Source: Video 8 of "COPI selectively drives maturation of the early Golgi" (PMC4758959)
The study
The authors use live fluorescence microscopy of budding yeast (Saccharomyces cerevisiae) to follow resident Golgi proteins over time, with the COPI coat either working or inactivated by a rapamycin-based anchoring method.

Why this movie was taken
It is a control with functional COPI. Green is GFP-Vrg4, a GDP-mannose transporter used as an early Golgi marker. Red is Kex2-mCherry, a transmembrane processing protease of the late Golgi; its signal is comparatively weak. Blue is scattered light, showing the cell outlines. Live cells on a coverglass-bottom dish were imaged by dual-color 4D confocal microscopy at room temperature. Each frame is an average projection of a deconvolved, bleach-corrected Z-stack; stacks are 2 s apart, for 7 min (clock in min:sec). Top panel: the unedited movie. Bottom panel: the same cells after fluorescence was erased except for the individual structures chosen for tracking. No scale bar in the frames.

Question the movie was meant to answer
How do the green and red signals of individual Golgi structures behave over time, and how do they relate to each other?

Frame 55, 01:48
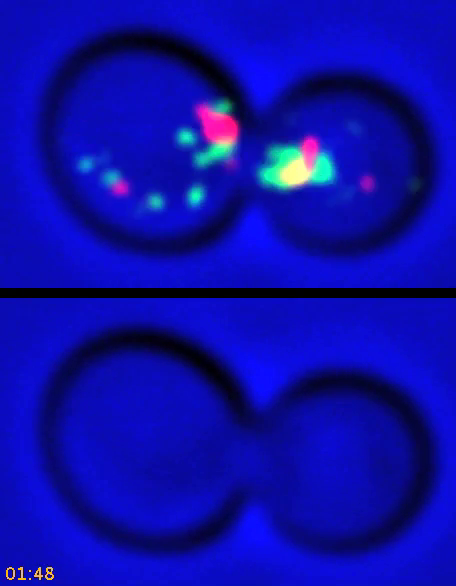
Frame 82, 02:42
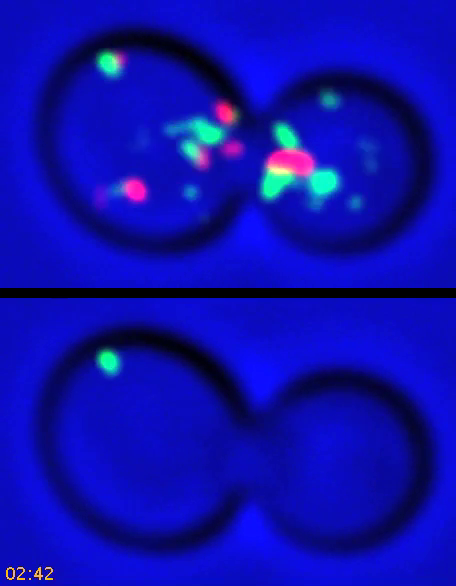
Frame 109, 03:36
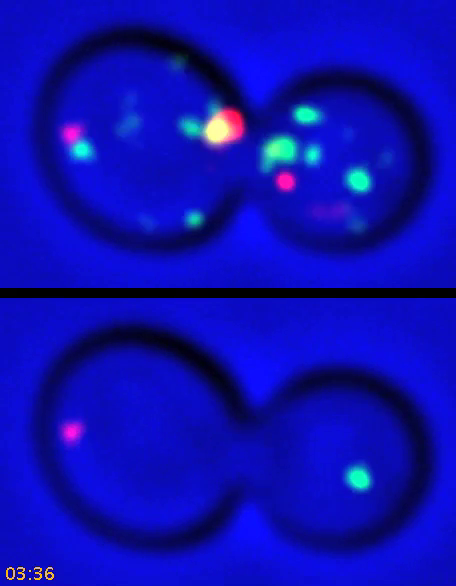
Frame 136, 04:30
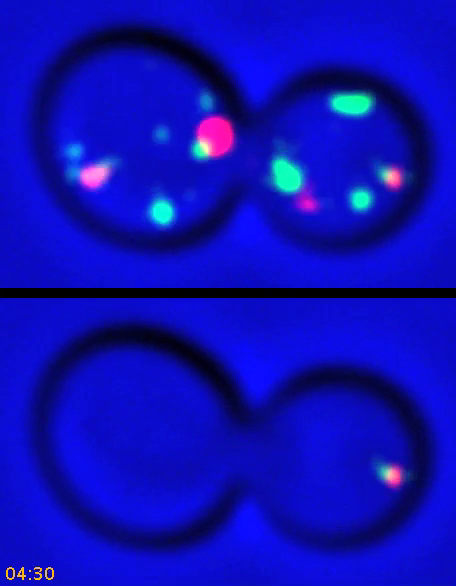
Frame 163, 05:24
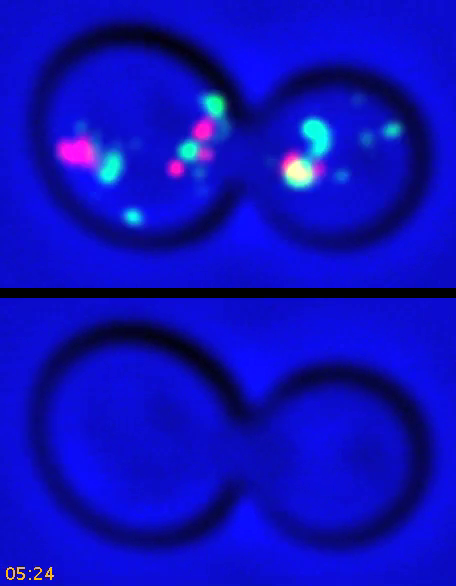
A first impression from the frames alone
The first tracked switch happens where a Kex2 body converges and a Vrg4 companion remains beside the new late cisterna. Seen: small and large untracked Kex2 bodies lie near the tracked Vrg4 spot at 2:48-3:00. The large one moves toward the cortex by 3:12, when the tracked Vrg4 is very dim and has itself moved. At 3:24 the tracked Kex2 is the only clear Kex2 body in that sampled region, and a separate Vrg4 spot stays beside it through 3:48. Note 4 saw the untracked Kex2 body apart at 3:22, which argues against simple replacement. Inference: besides in-place exchange by vesicles, one could propose that Vrg4 left as a visible fragment, that the companion is an unrelated younger cisterna, or that identities were swapped in tracking. Only the first explanation is ordinary maturation; fragment segregation would be a different mechanism.

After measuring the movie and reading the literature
Crowded Golgi neighbours around a normal maturation switch
As one yeast Golgi compartment changes from an early to a late protein, an older late compartment fades nearby and an early compartment sits beside it, but such neighbours are common in this crowded cell and ordinary maturation is the simplest reading.

The decisive tests, 3D tracking and a third membrane marker, cannot be run on these projections, so identities here are inferred. The companion-intensity test I could run is inconclusive for this event.

The first tracked cisterna carries Vrg4 until about 3:20 and Kex2 from about 3:18. The reader's neighbours are real. A large Kex2 body and the tracked spot go from 103 px apart at f84 to 42-47 px at f98-101, mainly by movement of the tracked cisterna. The large body is still separate at f102 and nearly gone at f103, and a Vrg4 companion stays near to f120.

One part needs correcting. The dim Vrg4 at 3:12 is mostly erasure: 75 k of green before editing, 32 k after, within 25 px. The true loss is at 3:18-3:22.

Kex2 appears on the tracked object: faint red is beside the green at f99, 5 px away at f100 and coincident at f101. In 2 of 2 tracked switches in this movie the red arises on or beside the green; the second has six frames of overlap. In both, Vrg4 neighbours were present beforehand. At the second, untracked Vrg4 does not gain as tracked Vrg4 goes. At the first, the change is about -14 k over 4 frames but +24 to +34 k over 8, against a loss of 35-72 k. A visible fragment or a tracking swap therefore cannot be excluded there.

Close neighbours are ordinary: 64% of 491 mother-cell Vrg4 detections have a Kex2 body within 45 px, against 58% (56-63%) when frames are shifted in time.

The old Kex2 body falls as the tracked one rises. The total is steady over f98-102 (6% variation; 1.6% of windows are as steady), but that span was chosen afterwards, and to f104 it is unremarkable. A neighbour also falls at the second switch, without conserving the total. Neither of two Video 6 rises shows such a loss. The large body had already lost signal without an acceptor, and pixels saturate.

Figure 11B plots this event as ordinary maturation and omits the ambiguous seconds. Figure 12B already draws Kex2 passing from older to younger cisternae in AP-1 vesicles, and PMC12458367 supports that route by vesicle capture. I keep ordinary maturation in a crowded field at about 72%; mechanism is untested, and nothing established here is new.

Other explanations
(a) Identity swap in tracking, about 12%. For: at f100-101 tracked green (67,143) could link to the weak red/green spot 11 px away or to the bright companion about 27 px away, and steps reach about 20 px; the 8-frame Vrg4 gain fits. Against: weak red was already on or beside the tracked green at f99-100, and green coincides with red at f101.
(b) Vrg4 leaves as a visible fragment, about 6%. For: companion abuts the tracked object at f97-98 and f102; 8-frame gain of 24-34 k. Against: green present earlier, 4-frame change negative, no gain at the second switch (0 of 1).
(c) Local Kex2 handover or fission, about 8%. For: opposed fluxes in 2 of 2 Video 8 switches, steady total over f98-102, a small extra red piece near the tracked spot at f101 (8 k, 17 px). Against: the large body had already gone from 248 k (f92) to 159 k (f95) without a tracked gain; total not kept at the second switch; 0 of 2 in Video 6; plateau variation 34% and saturation.
(d) Tracked Kex2 is the untracked body: rejected; both present at f101-102. Other: about 2%.

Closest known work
Nearest: PMC4758959, the source (opened): same event as maturation; neighbours not analysed. PMC12458367 (opened, passages): Kex2-bearing vesicles and AP-1/Ent5-dependent recycling from older to younger cisternae; shows the route by vesicle capture, not one imaged pair. PMC6504898 (opened, passages): early and late zones segregate within a maturing cisterna, and yeast cisternae show contact and separation. PMC10950332 (opened, passages): segregated zones in one cisterna. PMC5047698 (opened, passages): COPI needed for maturation and movement. PMC3397496, PMC8999060: abstract openings only, kiss-and-run alternative. Left as new: only the unproven coincidence of one fading Kex2 body with a nearby rise.

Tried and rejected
Repeated frames: none. Panel misregistration: best offset 0. My first 'no step up' claim for the companion: narrowed, because it depends on the span. Kex2 sum as proof of transfer: steady over f98-102 but not over f98-104, post hoc, saturated. Video 6 repetition: no matching donor loss. Proximity as a special feature: only slightly above time-shifted chance. Not possible: 3D tracking, third marker, photoconversion.

